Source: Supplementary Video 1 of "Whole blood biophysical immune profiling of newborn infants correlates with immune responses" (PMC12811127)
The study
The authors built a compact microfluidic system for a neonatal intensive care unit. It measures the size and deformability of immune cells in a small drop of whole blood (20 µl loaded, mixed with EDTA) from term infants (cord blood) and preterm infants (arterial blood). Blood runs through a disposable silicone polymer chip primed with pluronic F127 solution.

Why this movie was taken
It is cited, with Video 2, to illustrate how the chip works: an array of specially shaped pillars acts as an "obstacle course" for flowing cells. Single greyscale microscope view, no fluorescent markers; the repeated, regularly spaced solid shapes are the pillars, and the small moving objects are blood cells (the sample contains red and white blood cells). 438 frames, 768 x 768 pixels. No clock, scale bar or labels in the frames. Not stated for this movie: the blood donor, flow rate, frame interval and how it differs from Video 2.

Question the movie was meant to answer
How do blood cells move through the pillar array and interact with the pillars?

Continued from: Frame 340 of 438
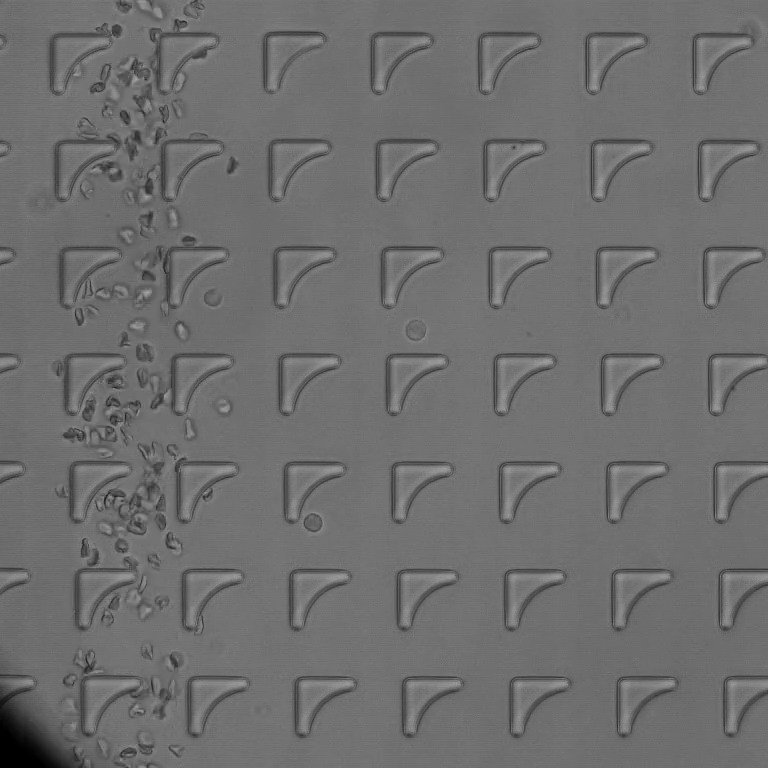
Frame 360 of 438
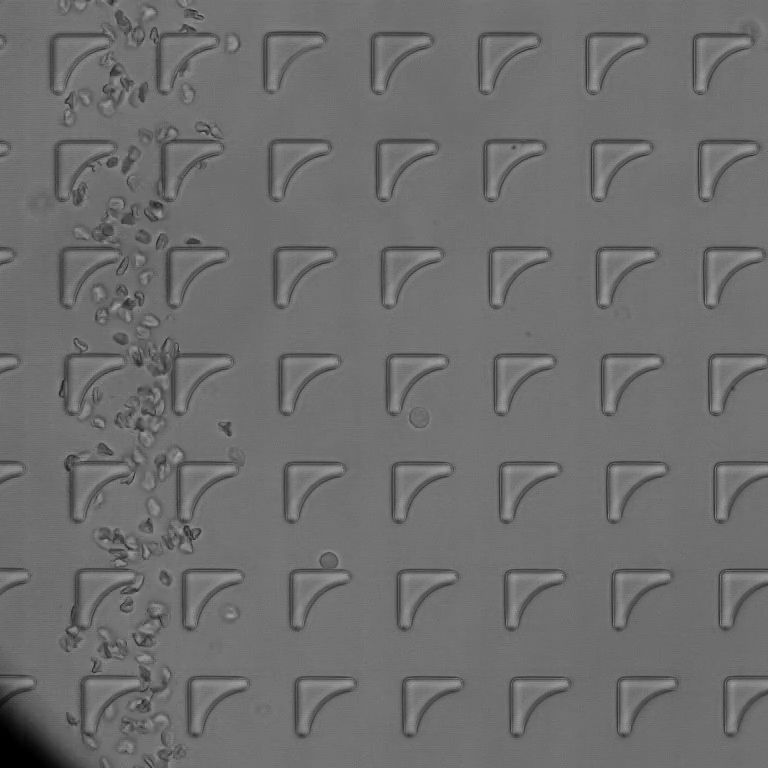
The second probable leukocyte is being bumped again, with less delay. It came nearly straight down from the previous pillar, then slowed almost to a stop downstream while its sideways motion rose. It met the next flat edge near the middle and is already sliding toward the tip, still circular. Missing the near-stalled corner probably shortens its pause, so landing position may set its pace. The third, also circular, brushed its edge, swept fast around the tip and curved back, needing little such pause.

A probable red cell shows that such pauses are not special to leukocytes. It lies domed against a flat second-column edge, flatter on the wall side, and has crept only slightly toward the tip throughout this interval. Near-stalled fluid probably holds it, although weak adhesion is possible.

The disc-like fourth body turned thin or oval again at two more tips, which supports a tilting or bending red cell. It also slowed from about 9 to 13 frames per row, and an angular cell behind it has nearly caught up.

The two cells split by one pillar, probably red cells, slid down its opposite sides and apparently met again at the foot. A tip-side passage can therefore be largely undone by the sheltered return path.

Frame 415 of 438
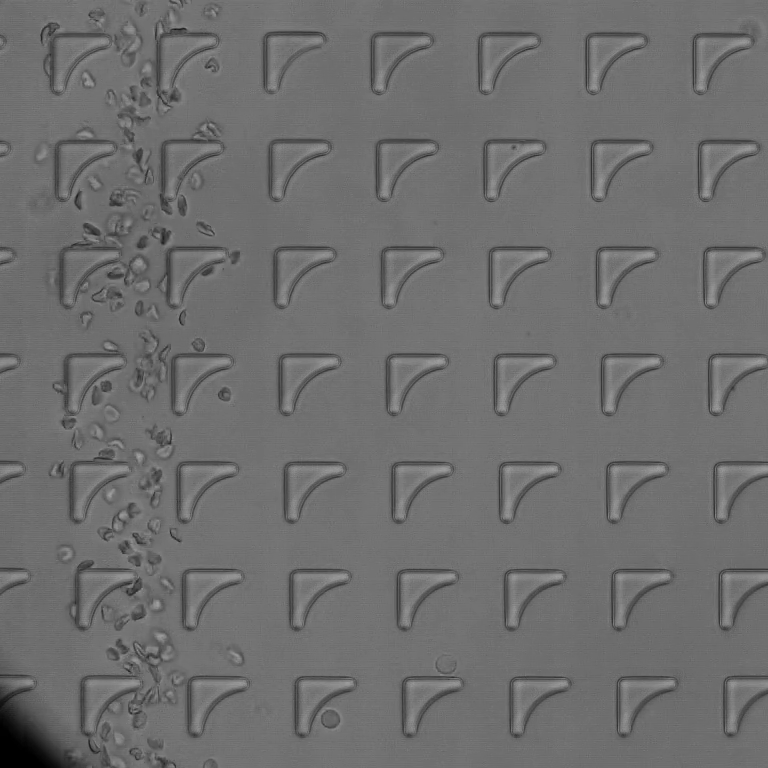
The array keeps bumping the second probable leukocyte, now with a shorter pause at each pillar. It rounded one tip, curved back, met the next flat edge near its middle again and is already behind that pillar's concave face, still circular. This row took about 39 frames, against 55 when it landed near the corner. Overall flow did not visibly speed up: this cell still drifts between pillars at the same pace, and the third leukocyte takes about 23 frames per row, slightly more than its earlier 19. A midpoint landing that avoids the stalled corner fits better, though a change in depth is possible. The third cell rounded two more tips, also circular, and is steadily catching up.

The domed red cell has finally moved on. After more than 60 frames against one edge it crept to the tip, wrapped around it and left, so even this long hold was reversible.

The fourth body again behaves like a red cell: an angular cell overtook it, and after another tip it appeared as a long, thin profile, as expected of a bending or tilting disc. A pale, shape-changing cell passed several second-column tips at roughly 10 frames per row. Brief tip contact therefore still does not identify leukocytes; repeated return to the edge while staying circular is more informative.

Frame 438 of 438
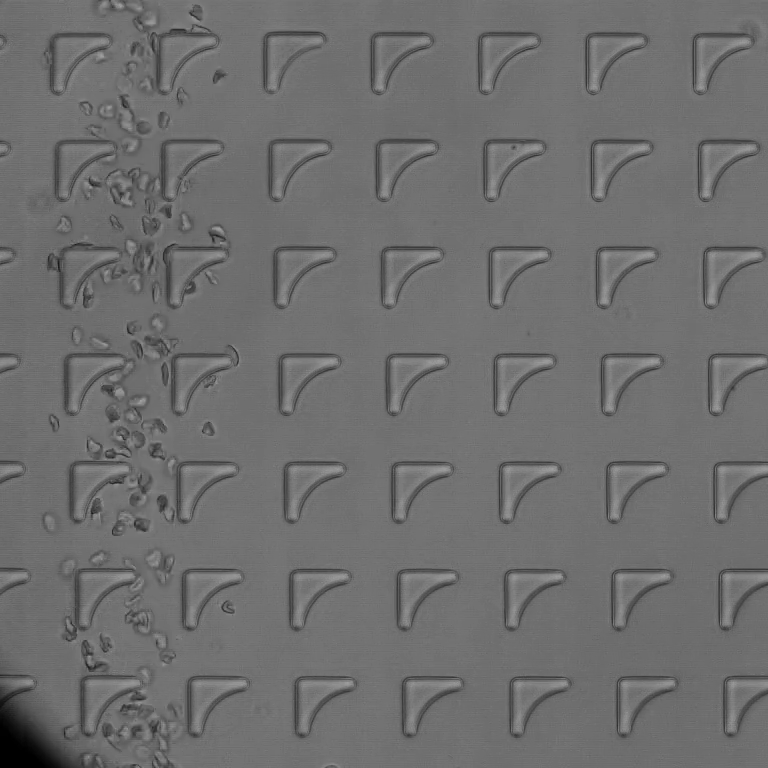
The third probable leukocyte has now made up almost a whole row on the second, although it began this interval upstream. The second drifted almost straight down behind its concave face and reached the downstream edge of view first, then nearly stalled there with only its upstream rim showing, probably as it met the next flat edge. Meanwhile the third swept around one more tip, curved back, drew level and has just slipped out of view ahead of it. Both stayed circular while visible, so the same bumped route supports very different speeds, probably set by distance from the walls.

Probable red cells negotiate the pillars by changing shape. One lay thin along a first-column edge, wrapped its tip as a crescent and folded beneath it within about 11 frames; another is now hooked around a second-column tip. A compact, angular cell rounded two second-column tips about 11 frames apart and now looks folded, so soft cells can also take successive tip-side passages.

Across the movie, bumping with retained roundness best separates the probable leukocytes from folding red cells. Final sorting and leukocyte stiffness remain unmeasured here, because each row shifts cells only slightly and no leukocyte visibly deformed.

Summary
Flow carries whole blood through pillars whose columns step slightly sideways each row, probably sorting cells by deterministic lateral displacement. A cell whose size and stiffness keep its centre away from the wall is steered around the tip at each row. A cell that thins can stay in near-wall fluid and leave on either side.

The first probable leukocyte entered by about frame 7, made its third bump by frame 71, and left after its seventh by about frame 190, at roughly 23–27 frames per row. A second, entering by frame 106, took about 49–55 frames per row, shortening to 39 by frame 415. A third, one column farther out and entering near frame 280, needed 19–25 and overtook the second only at the downstream edge of view, in the last frames. All stayed circular. Probable red cells folded and wrapped around tips, with the wraps that were followed closely lasting about 4–6 frames, but some first lay on a flat edge much longer, one for more than 60 frames. Real times are unknown because the frame interval is not given.

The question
The movie answers partly. It shows clearly that round, probable leukocytes meet a flat upstream edge, slide to the tip, round it and curve back toward the next pillar, row after row (frames 7–190 and 106–438). Probable red cells mostly pass between pillars; those touching one flatten, drape or hook, then leave by either side (frames 71, 88, 340, 438). Contacts slowed cells, but most were released. The centre of the blood stream stays in place while the columns step sideways by about a quarter of their spacing over five rows; the first leukocyte moves with the columns. This is the start of a separation, consistent with simulations of arrays with similar inverse L-shaped pillars, in which stiff red cells are bumped and soft ones bend at the protrusion and stay with the flow (PMC12113680).

Final sorting is not shown: seven rows shift a cell by only about a third of the column spacing, and some red cells also take successive tip-side passages. Cell identity rests on shape alone, and leukocyte deformability cannot be read, because none visibly deformed.

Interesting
1. Probable leukocytes on equivalent paths differed almost threefold in pace while the flow between pillars stayed steady. The slowest kept its centre nearest the wall, and it sped up as its landing point moved away from the corner. It looked almost as wide as the first cell, so pace may report depth in the channel, starting line or slight softness as well as size. The difference is well supported, its cause is not. Test: track beads of known size and cells of measured stiffness at known depths.

2. Two probable red cells on one edge left by opposite sides (frame 340). Starting position may decide a soft cell's route as much as its mechanics. Moderately sure, from few clear cases. Test: map release side against contact point, with normal and chemically stiffened red cells.

3. Smooth, round bodies travelled inside the red cell stream without being bumped, crossing a row in 6–8 frames (frame 158). They could be leukocytes not yet displaced, face-on discs, sphered red cells or, in newborn blood, nucleated red cells. Low confidence. Test: stain nuclei, CD45 and a red cell marker, and follow them farther downstream.

